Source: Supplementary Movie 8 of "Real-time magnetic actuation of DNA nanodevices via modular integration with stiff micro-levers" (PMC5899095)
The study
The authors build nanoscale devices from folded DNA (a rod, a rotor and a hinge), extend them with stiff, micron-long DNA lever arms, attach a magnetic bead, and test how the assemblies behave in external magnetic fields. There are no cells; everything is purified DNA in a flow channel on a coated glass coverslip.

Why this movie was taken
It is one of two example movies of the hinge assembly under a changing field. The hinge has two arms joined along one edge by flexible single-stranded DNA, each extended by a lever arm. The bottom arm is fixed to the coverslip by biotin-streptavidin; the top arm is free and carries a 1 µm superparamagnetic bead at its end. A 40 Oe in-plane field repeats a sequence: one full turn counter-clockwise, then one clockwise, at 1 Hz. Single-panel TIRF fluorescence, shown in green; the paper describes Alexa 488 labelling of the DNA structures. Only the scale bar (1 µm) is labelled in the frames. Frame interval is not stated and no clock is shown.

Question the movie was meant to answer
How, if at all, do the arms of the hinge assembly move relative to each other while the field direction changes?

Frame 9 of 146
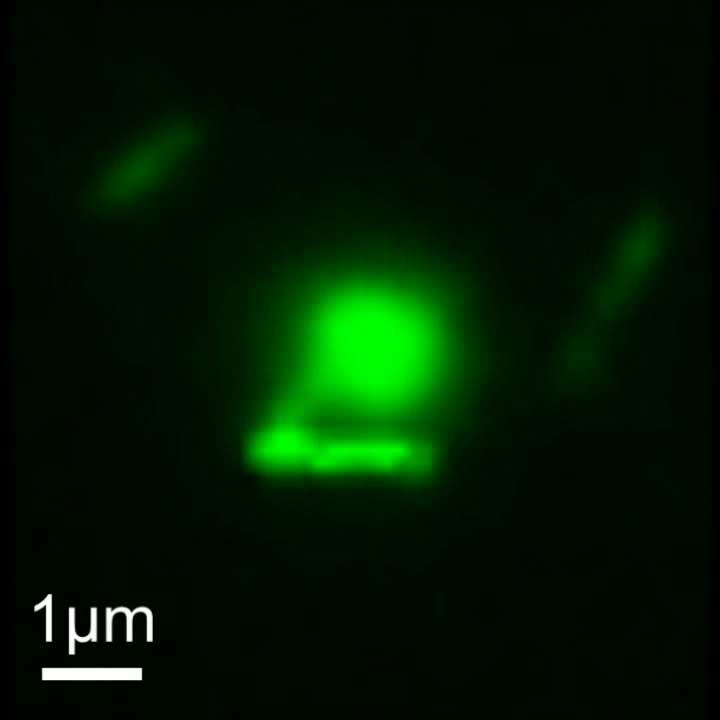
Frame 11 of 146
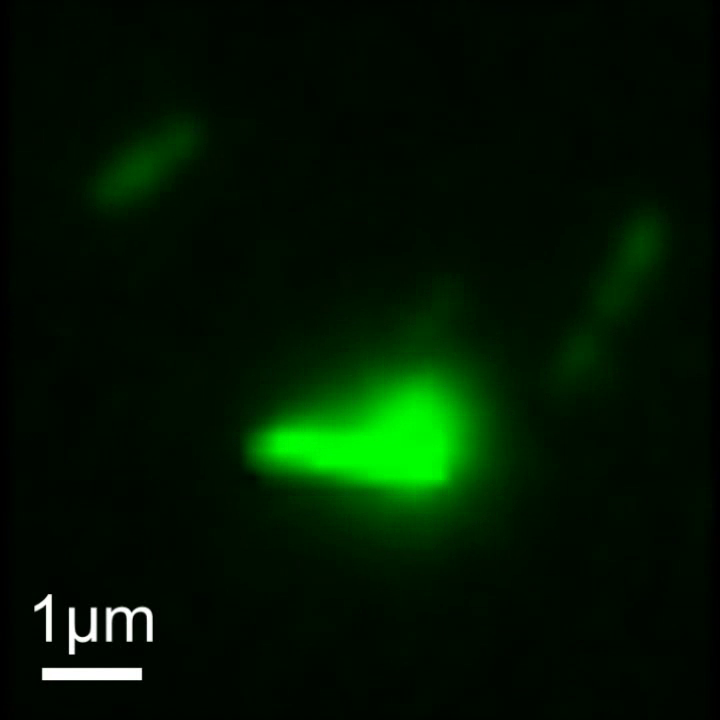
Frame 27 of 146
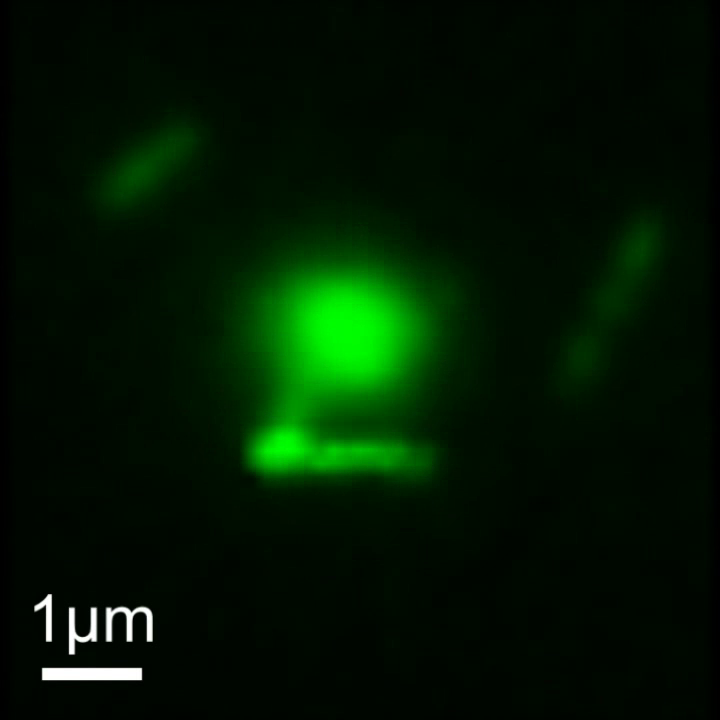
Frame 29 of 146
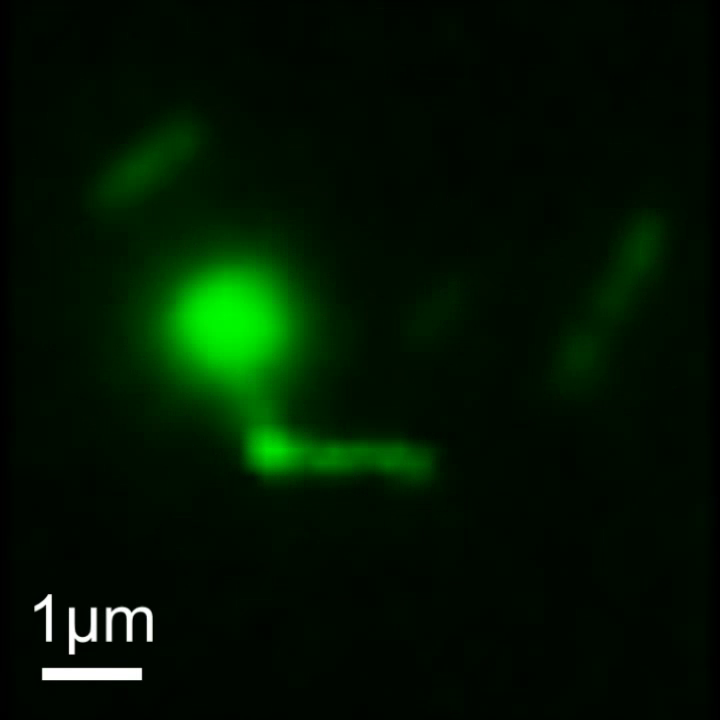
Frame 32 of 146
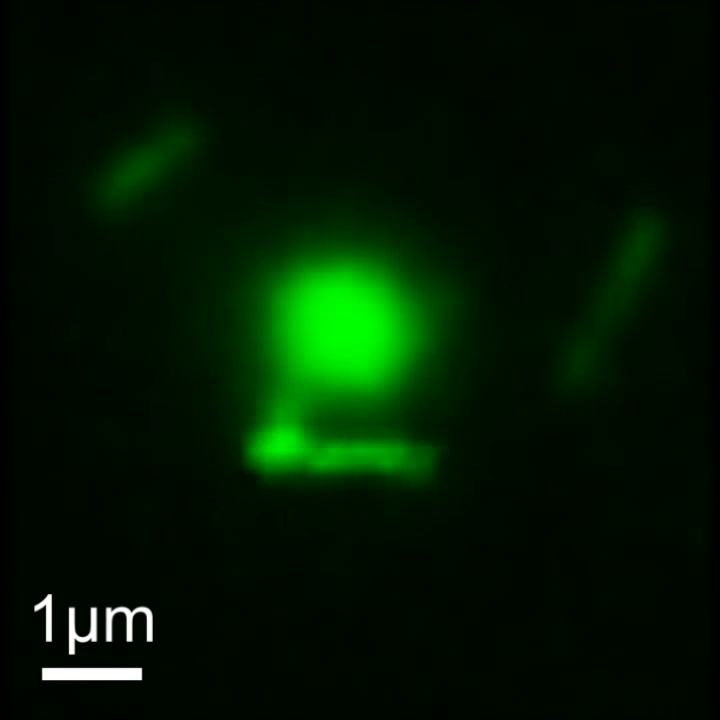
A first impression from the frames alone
Small reopenings inside the shut dwell may show the bead's torque changing sign. The shut phase is not a plain rest: the arm sits near 10° (frames 11, 13), drops to almost zero (frame 17), then is back near 10° (frame 21) before the slow rise to the stall; frames 38, 42 and 46 repeat the dip. If one swing spans both field turns, an arm waiting at the stop is left behind by well over 90°. A bead with a purely two-way magnetic axis should then be pushed open and follow the field again, giving more than one large swing per sequence; a bead with a remanent, one-way moment would reverse only beyond 180°. One large swing plus small reopenings fits neither extreme cleanly. Inference: the bead may have mixed magnetic character, switch its moment internally, or swivel on its attachment and lose torque. The dip and slow rise could then be partial slips, linking the dwell and the two-stage opening in one mechanism.

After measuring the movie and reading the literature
Closed DNA hinge still moves with the field
In 5 of 6 cycles of one hinge, the bead-carrying arm sinks 5 to 12 degrees further after it has shut and then lifts again; this is real, but the field was not recorded, so the movie cannot show that the magnetic torque changes sign, and a springy arm pressed against a soft stop explains it at least as well.

First, what could not be done: the field angle was not recorded, so no torque sign can be read from this file. No other movie repeats the same drive, so everything rests on one hinge and six cycles.

A DNA hinge with one arm glued down and one pulled by a magnetic bead opens and shuts as a field turns once one way and once back. Do small motions while it looks shut betray a reversal of the bead's torque?

The motion is real. With repeated frames removed and the saturated bead fitted by its glow, the cycles overlay closely, with a period of 19.7 images. The arm arrives near 24 degrees on my scale, sinks to about 16, then climbs into the two-stage opening. The sinking is 5-12 degrees in 5 of 6 cycles and 0.7 in the other; the recovery is seen in 6 of 6, and two independent measures agree. A hinge held shut in Movie 10 wobbles by only 1.0-1.5 degrees. The description needs correcting: the later 'reopening' is the start of the slow rise, and a separate rebound appears in only 2 of 6 cycles, around smeared images. In Movie 9, turned by hand, neither shut dwell has a dip.

The deepest point falls 0.47-0.51 of a period after the widest opening in 5 of 6 cycles, as a back-and-forth drive would give if both are turning points. Among simple drag models, a torque that keeps its sign and grows with field lead, as springy parts would give, fits the whole cycle best in 6 of 6 cycles: 4.2 degrees rms, against 6.4 for mixed, 7.5 for one-way and 9.2 for two-way moments. Three cautions apply. Within the shut phase alone it beats the mixed model in only 3 of 6 cycles and loses in 2. Its stop is broad. And a saturating sign-constant torque fits less well and gives no dip. So the dip does not require a sign change, but a sign change is not excluded. The reader's remark that one swing fits neither extreme is half right: both can give one swing, but fit poorly.

The paper shows the shut phase as one panel (Fig. 5b) with no trace; Figs 2 and 3 are schemes and static images. It already states that the beads have both kinds of moment, and later work studies this. The lever's published stiffness makes bending plausible (inference).

Verdict: a genuine small detail, not described by the authors, probably elastic, mechanism untested. A synchronised field record would decide.

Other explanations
1. Torque sign change from mixed one-way and two-way moments (first reader). For: the paper says these beads have a small permanent moment below 30 Oe and an induced easy axis above 150 Oe, with 40 Oe between; the model gives one big swing plus a small bump and fits the shut phase better in 2 of 6 cycles. Against: worse whole-cycle fit in 6 of 6 cycles despite two extra parameters; peak too low. About 0.22.
2. Pure two-way axis. Best fit gives reopenings to about 33 and 51 deg that are not in the data, and is worst in the shut phase (9.8-13.5 deg). It can give one large swing per sequence. About 0.03.
3. Bead rolls, swivels or rides over the fixed arm, so its centre moves without equal hinge motion. For: centre-to-hinge distance falls from about 175 to 145 px when shut. Against: not separable from out-of-plane tilt, to which the paper ascribes radial changes. About 0.2.
4. Imaging artefact. Repeats removed; two independent measures agree; smear probably explains part of the 2 rebounds. About 0.05 for the dip.

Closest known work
Nearest is the source, PMC5899095 (opened): same device and bead, states both permanent and induced bead moments. Left as new: only the measured 5-12 deg phase-locked motion inside the phase it calls closed, in one hinge.
PMC12895231 (opened passages): 1 um MyOne beads; free-energy minima every 180 deg and slow magnetisation relaxation up to seconds; argues against a fixed permanent dipole at high field; no hinge or stop.
PMC13626079 (opened passages): superparamagnetic dimers in weak field, induced plus permanent moments, small hops versus full flips on field reversal; same mixed-moment idea, different object.
PMC5339722 (opened passages): MyOne beads driving or stalling a flagellar motor; same torque principle, no compliant stop.
PMC13579214, PMC4264372 (abstracts only): magnetic DNA origami rotors; asynchronous bead rotation.

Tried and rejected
Stage drift from a side rod: centroid correlated with arm angle (r 0.71-0.85), but the box is contaminated by bead glow, so drift is not measured; the rods look still by eye.
Arm bend near the hinge: no change, uninformative.
Clock from Movie 2: about 22 deg per unique image at 1 Hz (after a failed version), i.e. about 16 images/s. This disagrees with the 10 images/s inferred from Fig. 5b, so frame rate differs between movies or the inference is loose.
Model bounds: soft wall hit its 40 deg limit; widened in checks. One-way fit moved from 7.5 to 9.0 between checks (a poorer optimum or a stop-stiffness limit) and returned to 7.5; ranking of the linear model as best did not change.
A clipped sign-constant torque fits less well than the linear spring (5.45) and has no dip: so constant sign alone is not enough, compliance growing with field lead is needed.
First fitting script crashed.

